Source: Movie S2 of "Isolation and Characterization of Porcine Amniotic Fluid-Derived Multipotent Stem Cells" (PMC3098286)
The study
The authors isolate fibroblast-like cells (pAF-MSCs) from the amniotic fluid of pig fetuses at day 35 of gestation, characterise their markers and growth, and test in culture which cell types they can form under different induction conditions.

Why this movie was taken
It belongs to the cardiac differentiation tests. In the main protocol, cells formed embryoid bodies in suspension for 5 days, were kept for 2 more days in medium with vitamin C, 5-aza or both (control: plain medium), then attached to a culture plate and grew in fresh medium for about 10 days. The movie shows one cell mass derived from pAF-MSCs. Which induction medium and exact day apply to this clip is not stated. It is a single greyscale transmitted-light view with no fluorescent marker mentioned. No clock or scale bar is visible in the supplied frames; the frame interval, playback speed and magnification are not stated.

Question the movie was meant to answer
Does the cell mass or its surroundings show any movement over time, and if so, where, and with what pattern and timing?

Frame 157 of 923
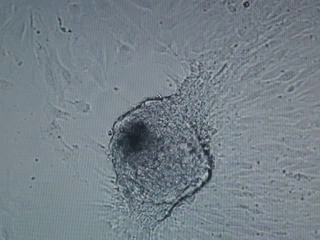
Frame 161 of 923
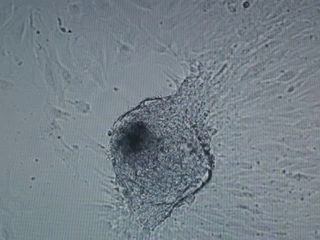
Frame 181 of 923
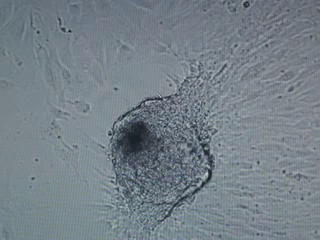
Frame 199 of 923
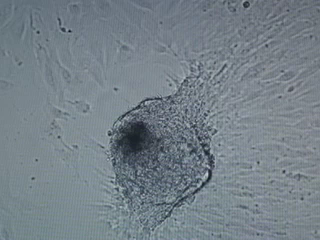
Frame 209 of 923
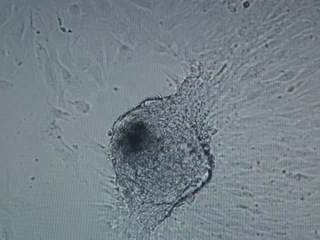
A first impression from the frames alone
Repeated fast convergence of opposite flanks, with a smaller common shift of the surroundings that follows the same timing. Frames and earlier notes: the flanks move toward each other, the lower taper rises and the free margin thickens, then all recover within a few frames. The outline shrinks by about 1% at most. Distant debris shifts at the same times but in one direction, not toward the mass. Established knowledge: a rigid stage shift cannot bring opposite flanks together, and camera zoom or focus breathing should also move distant debris radially. Inference: part of the movement is probably real contraction, with a vibration on top. A third option is that a tall, soft mass rocks or goes out of focus when the dish is jolted. Which comes first, the mass or the field, is the key unknown.

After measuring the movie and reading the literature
"Beating" cell mass tracks whole-field focus wobble
The cell mass does appear to squeeze inward repeatedly, but at all 16 measured squeezes the dust and cells far from it also lost contrast, so much of this apparent beating is probably small focus changes of the whole picture, although some real contraction cannot be ruled out.

The deciding experiments, a controlled focus step, a fixed aggregate that is tapped, and calcium imaging, cannot be run from these files. What follows is a test by association.

A contracting mass should pull its flanks inward, tug the cells attached to it, and leave distant dust unchanged. The first reader saw the flanks converge while the surroundings shifted at the same moments.

That observation is right. The mass converges by up to 0.4% in area, while the surroundings, fitted the same way, stay within 0.03% and simply slide together. The best match is at zero lag; a mass lead of under two frames is possible. The 16 convergence peaks are irregular, with 11 in one burst.

Reading it as contraction with vibration on top is less secure. The adjacent sheet is not measurably drawn in. Averaged over 16 debris spots, contrast falls at 16 of 16 peaks, against at most 12 in time-shifted controls. Debris contrast alone predicts just over half of the convergence in held-out stretches.

Other measurements point the other way. Only 12 of 16 spots follow the pattern clearly and one opposes it. Among 121 unselected blobs the typical link is weak. The spots were hand-chosen, the contrast changes are only 2-4%, and 29-47% of the convergence stays unexplained. Weak real contraction may sit in that remainder.

The other movies show that focus change accompanies this pattern. In S1, the "fast beating" mass, a distant debris spot loses contrast at 54 of 55 convergence peaks and a second at 45 of 55. Debris areas off the mass predict 90% of the motion, and the debris visibly jumps between sharp and blurred. In S3, a flat nucleus in another cell sharpens in 14 of 16 events, and edge contrast reverses. Debris in S3 is less consistent: 10 of 16 for one dot, 3 of 16 for the other.

I conclude that focus wobble is probably the main source of the apparent beating in S2 (about 70%). What causes the wobble, and how a thick dome turns it into apparent shrinkage, is inferred.

The paper labels this mass slow beating at 25-50 beats/min and, in the passages and figures read, shows no motion trace or focus control. Later studies of human amniotic fluid cells found cardiac markers without spontaneous contraction; they do not test these pig cells. The claim is limited to these three movies.

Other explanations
1. Real contraction plus shared vibration (first reader), about 27% that contraction is the larger part. For: opposite flanks converge with no field convergence; unexplained variance; lag asymmetry. Against: debris contrast falls at 16 of 16 peaks, no pull on the sheet, S1 gives the same pattern with visible defocus. Some smaller contraction under the wobble: about 40%.
2. Rigid stage or camera shift alone: rejected; the field shifts but does not converge.
3. Camera zoom: rejected; far-field divergence sd 0.012%.
4. Rocking of a tall soft mass: predicts one-way sway; may contribute. Inference, not tested.
5. Codec artefact: affects timing but the coupling survives phase correction.
6. Contraction itself moving the dish or focus: implausible, not tested.

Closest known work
Nearest: PMC3098286 (opened), the source, reports this movie as a slow beating mass. Left as new: the coupling of that motion to field shift and debris contrast in its three movies.
PMC6349909 (opened): human amniotic fluid stem cells gained cardiac markers but did not contract spontaneously; other species and protocol.
PMC7794729 (opened): review saying amniotic fluid stem cell derivatives do not contract spontaneously.
PMC3546995 (opened): mesenchymal progenitors treated with 5-azacytidine express cardiac genes but no contractile cells were seen; other cells.
PMC10643565 (opened in part): 2D analysis of 3D cardiomyocyte clusters is ill-posed and plane-dependent; not about focus jolts.
PMC7810870, PMC5435315, PMC3984432 (not opened): abstracts only, on beating cells or video beating analysis.
One search for a comment or correction on the source paper found none.

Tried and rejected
Field-averaged blur term: weak in S2 and absent in S1, where defocus is plain by eye, so it is an unreliable measure. The 121-blob predictor gave R2 0.75 but had no null and included texture near the mass, so it is not relied on. The 16 spots were hand-chosen after a check, which can favour the reading; all 16 were kept in the event count. Stripe pattern: no relation to the shift. Early S1 focus score: uninformative. In S3 a second-plane dot appears in only 10 of 16 events and the left dot falls by 2 sd in only 3 of 16. Beats per minute cannot be tested because the frame rate is unknown.

